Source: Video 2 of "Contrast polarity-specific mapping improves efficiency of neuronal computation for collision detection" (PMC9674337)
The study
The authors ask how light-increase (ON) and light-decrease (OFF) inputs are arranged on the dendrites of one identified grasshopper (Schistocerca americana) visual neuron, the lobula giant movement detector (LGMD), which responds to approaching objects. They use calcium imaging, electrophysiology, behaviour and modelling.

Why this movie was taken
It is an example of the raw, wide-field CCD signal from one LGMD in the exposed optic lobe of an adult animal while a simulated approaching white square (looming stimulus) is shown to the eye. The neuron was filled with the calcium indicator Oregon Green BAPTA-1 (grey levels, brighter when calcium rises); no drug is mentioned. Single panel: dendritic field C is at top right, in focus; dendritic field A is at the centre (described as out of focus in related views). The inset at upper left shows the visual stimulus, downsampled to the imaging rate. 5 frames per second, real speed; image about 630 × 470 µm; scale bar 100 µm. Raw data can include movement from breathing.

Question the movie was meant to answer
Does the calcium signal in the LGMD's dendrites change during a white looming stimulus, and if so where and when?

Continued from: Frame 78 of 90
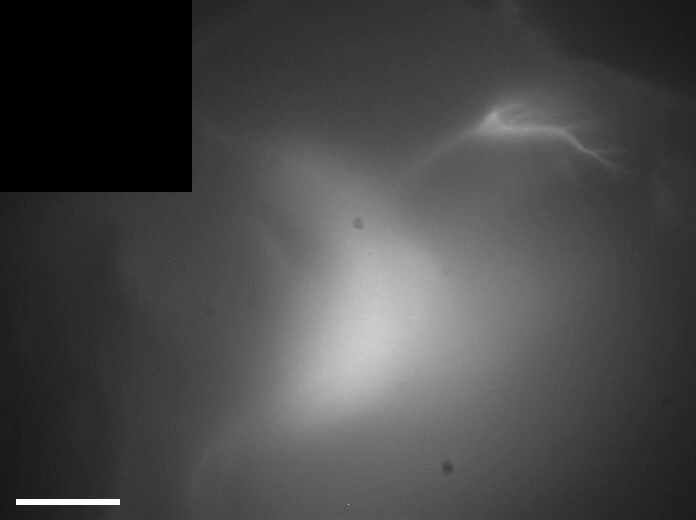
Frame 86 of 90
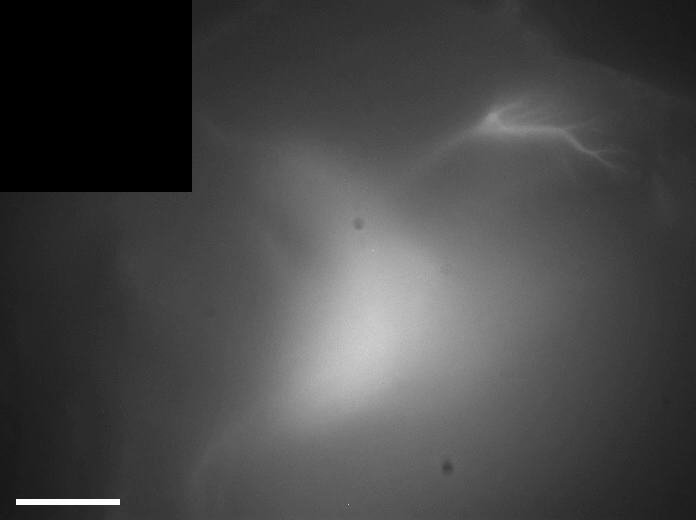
The LGMD's calcium is settling everywhere, but field C has not reached rest. After another 1.6 seconds of darkness its base has fallen from about 19% to 12% above the pre-stimulus level and its main branch from 17% to 11%, with no abrupt step. Pumps and exchangers are probably still finishing the slow clearance, 5.6 seconds after expansion ended. The branches hold their position, so softening explains little of it.

Field A and the trunk lose the small OFF response over the same interval. Field A's outer branches go from about 3.5% to 2% above rest and the trunk from about 6% to 3%, without a further rise or rebound.

The two light changes have so far engaged different parts of the cell. Brightening expansion raised calcium strongly in field C and the trunk, and darkening raised it weakly in field A and the trunk. This favours ON excitation on field C and OFF excitation on field A. It does not exclude ON input to field A, because light scattered from field C and the trunk could hide a weak rise there.

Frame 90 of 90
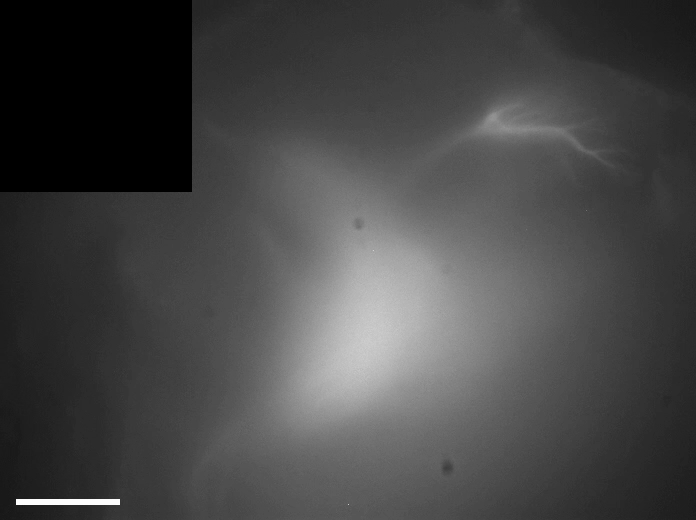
The LGMD is still clearing calcium in this last 0.8 seconds, 3.6 seconds after the square vanished, and no new entry is visible. Field C's base ends about 9% above its pre-stimulus level, its main branch about 9% and its fine upper twigs about 5%, all still edging down, so extrusion still slightly exceeds entry. The trunk and field A end within about 2% of rest.

Over the whole trial, field C's large transient rose during the final rapid expansion, began falling once expansion stopped and did not return at light offset. Its twigs led and its base lagged, and the trunk rose next. The offset instead gave a small, brief rise in field A and the trunk. That supports ON excitation reaching a field earlier linked mainly to inhibition, with OFF excitation reaching field A. One raw trial cannot separate synaptic calcium entry from voltage-gated entry, however, and field A's blurred glow, mixed with light scattered from brighter parts, leaves any small ON response there unresolved.

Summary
The LGMD pools visual signals across one eye and, through the DCMD, helps trigger escape from approaching objects. A white looming square tests its ON inputs, with Oregon Green BAPTA-1 reporting dendritic calcium. The cell stayed at baseline in darkness until the square appeared at about 5 s, and through its slow early growth.

Field C's fine upper twigs began brightening at about 10.2 s, followed by its main branch and base. The signal rose steeply as expansion accelerated and peaked at 11.4 s, when the main branch was about 90% above rest. The trunk, where field C's neurite joins the central glow, rose to about 28%, mostly from 11.0 s, probably because excitation made the cell depolarise and fire. Many ON columns were probably activated almost together, and calcium entered through receptors, voltage-gated channels or both.

Calcium fell from 11.6 s despite the steady bright square, fastest in the twigs. The main branch lost half its rise in about a second and was still about 9% above rest at 17.8 s. When the square vanished at 14.2 s, field A's outer branches and the trunk rose by about 2% of resting fluorescence within 0.4 s, then faded, while field C kept falling.

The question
Yes: dendritic calcium changes during white looming, clearly in field C and late in the expansion. The rise starts in the twigs at frames 52–54, is plain across the arbor by frame 55, peaks at frame 58 and falls from frame 59, with frames 1–49 as baseline. The trunk also responds, from frame 56. Field A rises by only about 7–9% at the peak, and scattered light could account for much of that; its clearest own signal is the small OFF response at frames 72–75. Timing within the calcium record is good to one frame, but the inset is less exact: the processed version of the same trial shows the square at full size one frame earlier and removed one frame later. This single raw trial supports ON excitation reaching field C and OFF excitation reaching field A, but does not locate the synapses or identify the calcium's route.

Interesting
1. Field C's calcium rises mostly in the last 0.6 s or so of expansion, although the square was visible for several seconds. Coincident ON inputs may need to pass a voltage threshold, or synaptic entry may simply follow the growing number of active columns. Sure of the timing, unsure of the mechanism. Test: vary approach speed while recording dendritic voltage, and block calcium channels or nicotinic receptors.

2. Field C's twigs lead its base on the rise and clear sooner: by frame 71 they keep about a sixth of their peak, the base about a third. Inputs may arrive on the twigs, or thin processes may simply change calcium faster. Sure of the order, unsure of the cause. Test: use small local ON stimuli with fast two-photon imaging, and compare with current injection.

3. Light offset raises calcium in field A and the trunk but not in field C, and a black looming square in the same cell also raises it in field A's outer branches. The black square brightens field C too once it fills the display, so field C's calcium is not strictly silent for darkening stimuli. Spikes or depolarisation may spread into it, or OFF input may reach it. Fairly sure of the observations, unsure of the explanation. Test: image OFF flashes and black looms of several sizes while recording spikes and blocking inhibition.

